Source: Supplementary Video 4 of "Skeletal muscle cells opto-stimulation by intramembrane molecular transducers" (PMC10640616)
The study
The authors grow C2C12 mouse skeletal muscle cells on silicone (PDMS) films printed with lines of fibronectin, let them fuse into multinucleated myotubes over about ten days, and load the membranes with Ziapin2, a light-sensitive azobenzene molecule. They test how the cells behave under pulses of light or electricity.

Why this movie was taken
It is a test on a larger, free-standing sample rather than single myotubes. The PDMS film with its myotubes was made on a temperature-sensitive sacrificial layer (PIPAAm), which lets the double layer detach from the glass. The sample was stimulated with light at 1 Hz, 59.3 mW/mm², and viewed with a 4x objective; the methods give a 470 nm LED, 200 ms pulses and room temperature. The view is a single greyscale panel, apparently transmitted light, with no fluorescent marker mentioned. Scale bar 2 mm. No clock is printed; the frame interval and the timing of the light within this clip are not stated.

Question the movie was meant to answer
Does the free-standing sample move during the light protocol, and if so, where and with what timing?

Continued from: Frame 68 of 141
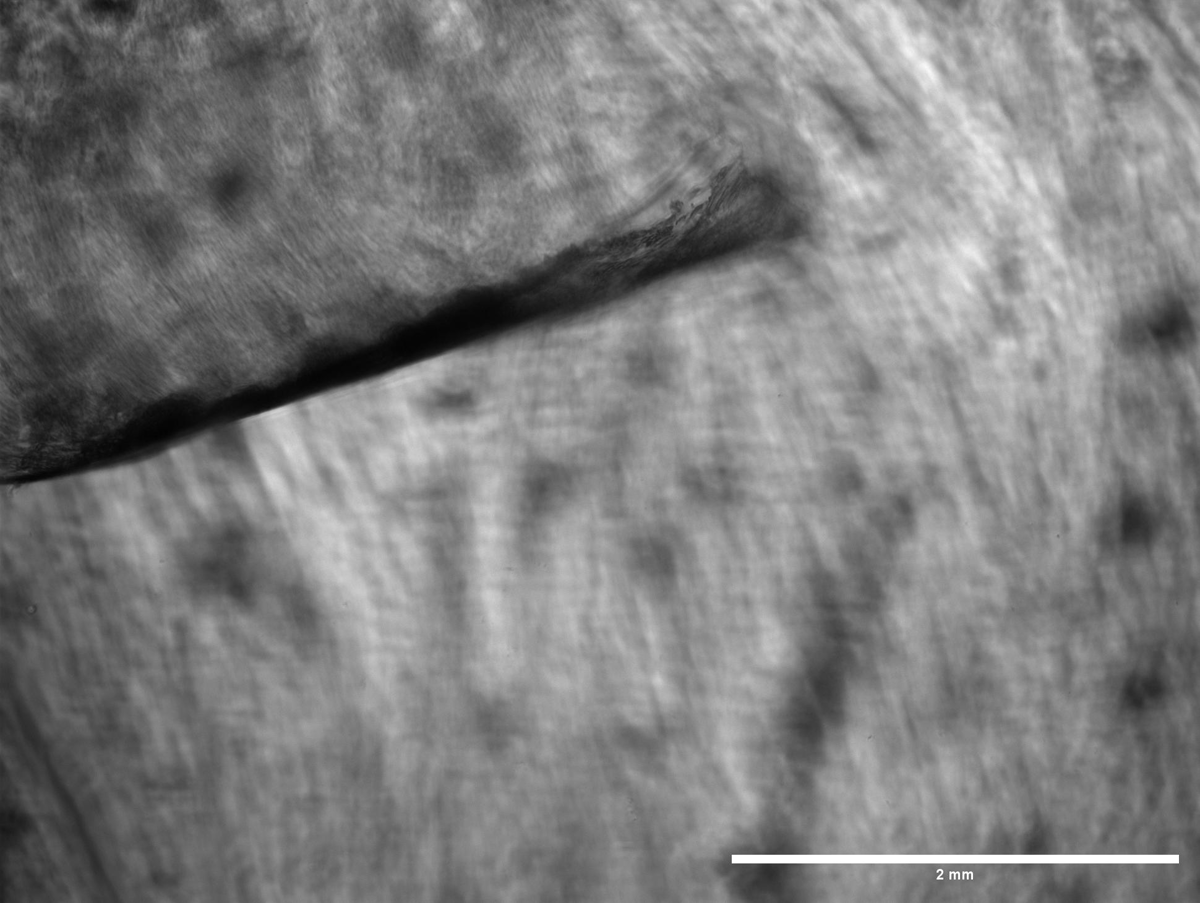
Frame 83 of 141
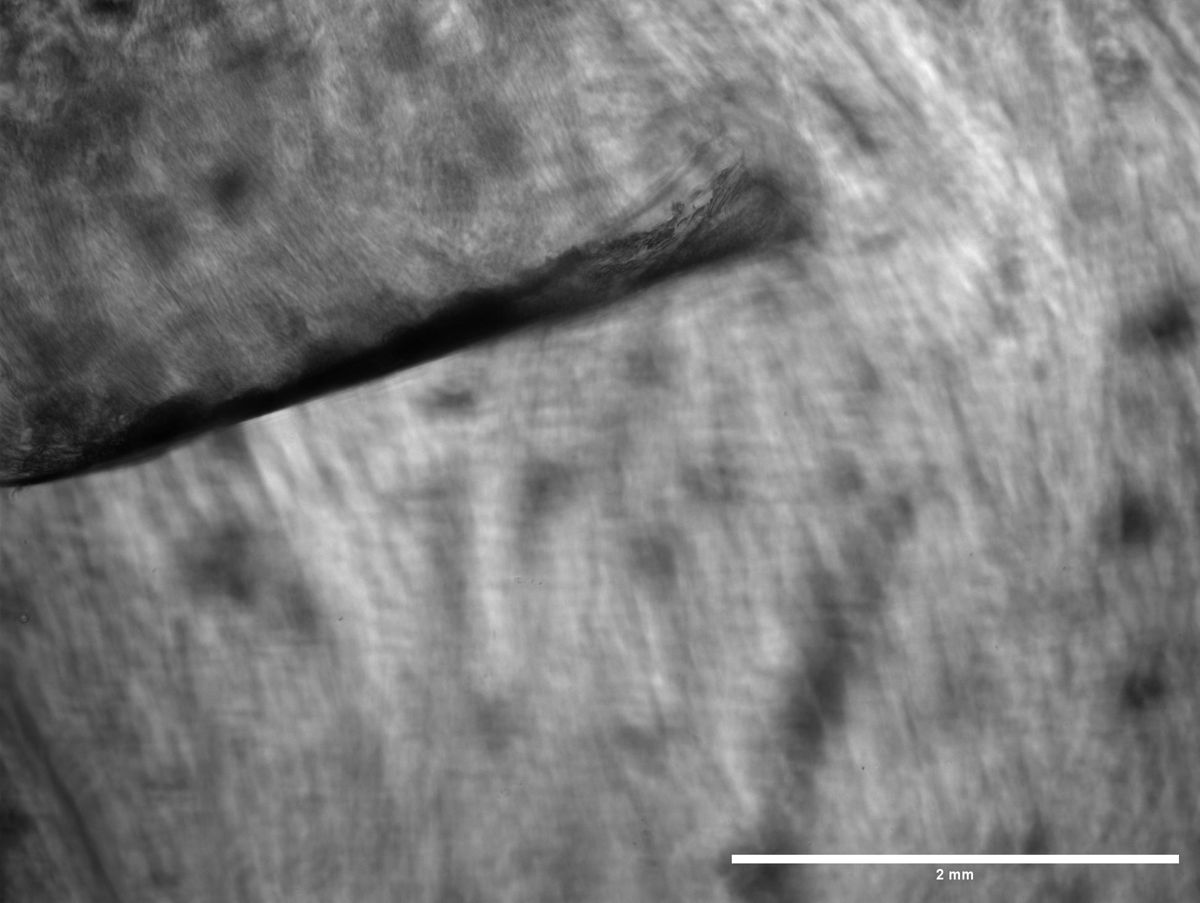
The myotubes are still twitching and the sheet still relaxes to the rest shape of frame 68, so the elastic recoil is intact and no contracture has built up. In the latest cycle the fold sits about 33 µm toward the blurred tissue, is back at rest one frame later, then stays about 15 µm displaced in the next two frames, including the current one. The full return in between argues that this is a beat in progress, not a new resting offset.

Two partly displaced frames in a row probably catch a beat on either side of its peak, during rise and relaxation, though a plateau or a weaker twitch would look similar. The same kind of pair occurs at frames 71 and 72, with larger single-frame beats between the two, as expected if the frame rate and the beat are slightly out of step. If frames are about a third of a second apart, such a twitch lasts at least that long, plausible for immature myotubes at room temperature, where calcium reuptake is slow. The smaller displacement is therefore weak evidence for fatigue.

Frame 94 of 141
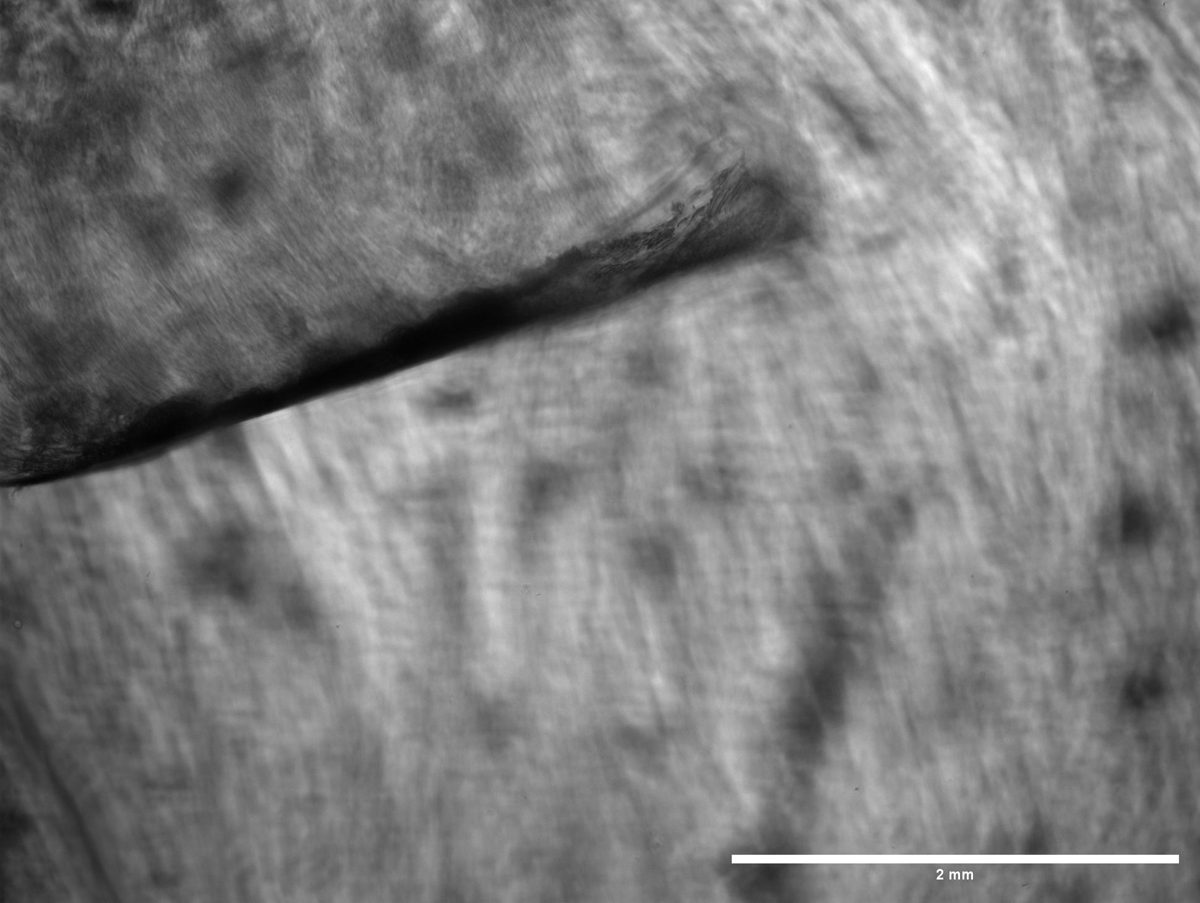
The myotubes keep twitching with a regular rhythm, and the sheet still recoils fully between beats. The fold lies about 30 µm toward the blurred tissue, returns close to rest one frame later, then sits about 12 to 16 µm displaced in the next two frames, while the blurred tissue barely moves. The previous note described almost the same sequence, so the current frame nearly matches frame 83 because it catches the same phase, not because the sheet has stopped.

That recurrence supports uneven sampling of a steady beat, with the two partial frames probably on either side of a peak. Alternating strong and weak twitches are not excluded. The earlier three-frame rhythm is probably only a rounded value: four beats in eleven frames would give about 2.75 frames per beat, or roughly 0.36 s per frame if this is 1 Hz pacing. Such regularity favours an external pacemaker over unsynchronised spontaneous firing, but still does not separate Ziapin2 from another effect of the light. Neither fatigue nor contracture is evident.

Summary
Aligned C2C12 myotubes on a soft, released PDMS film form a muscle sheet. When enough of them fire together, calcium-triggered actomyosin force deforms the film, and elastic recoil with calcium reuptake restores it. No beat occurs through frame 15, although the ragged tip creeps by several micrometres. At frame 16 the folded edge steps by roughly 12–25 µm, and about 45 beats follow, the last at frames 137–138. They come every 2.745 frames, about four per 11 frames, with peaks of about 43 µm. The uneven beat sizes depend only on when each beat is sampled, so they are not alternating strong and weak twitches. Overlaying the beats gives one twitch shape: it rises in about a fifth of the cycle and is back at rest about 0.4 of a cycle after the peak. If the rhythm is the 1 Hz pacing, frames are about 0.36 s apart, the quiet period lasted 5–6 s, and each twitch rises in about 0.2 s and relaxes in about 0.4 s. There is no fused contraction or tearing. Sampled peaks are somewhat smaller late on (about 37 µm), which could be mild fatigue or sampling slightly off the peak.

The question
Largely answered. The sample moves: the folded edge and the myotube-bearing film more than a millimetre behind it twitch, while the blurred tissue stays still, so this is not movement of the whole dish. Movement starts abruptly at frame 16, keeps one regular rhythm and stops: the beat due at frame 140 is missing, although the clip ends too soon to show a long rest. A sharp start, fixed rhythm and sharp stop fit a 1 Hz train better than spontaneous twitching. The paper's clips of myotubes at 0.5 and 1 Hz also show quiet, regular beats, then quiet, with beats every 38 and 19 frames, the twofold ratio expected if both were filmed at the same speed. Neither the frame interval nor the light pulses are marked, so absolute frequency and delay after light cannot be measured. Without a film lacking Ziapin2 or cells, the trigger is also unproven.

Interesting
First, the fold takes a new rest position at onset, before the first resolved twitch peak, and keeps it after the last beat. The step moves the fold and ragged tip much more than the myotubes beside them, unlike a twitch. The tip was already creeping before it, and creeps about 20–25 µm further by the end. This favours a film that slips and settles over sustained myotube tension, with moderate confidence. Longer recording before and after light, with and without blebbistatin to block myosin, would separate the two.

Second, the fold moves outward and the in-focus myotubes move with it, by amounts that generally grow toward the fold. Simple in-plane shortening would probably draw the edge inward, so bending or rolling of the curled film is a moderate-confidence guess. Side-view or fast three-dimensional imaging with myotube orientation would test it.

Third, beating reaches its full size at once, allowing for sampling, and over a wide area, which suggests many myotubes reach threshold together. A few strong myotubes, or some gap-junction coupling between these immature cells, could also move the film, so confidence is low. Fast calcium imaging with recorded light pulses, with and without Ziapin2, would show how many cells respond and which triggers them.

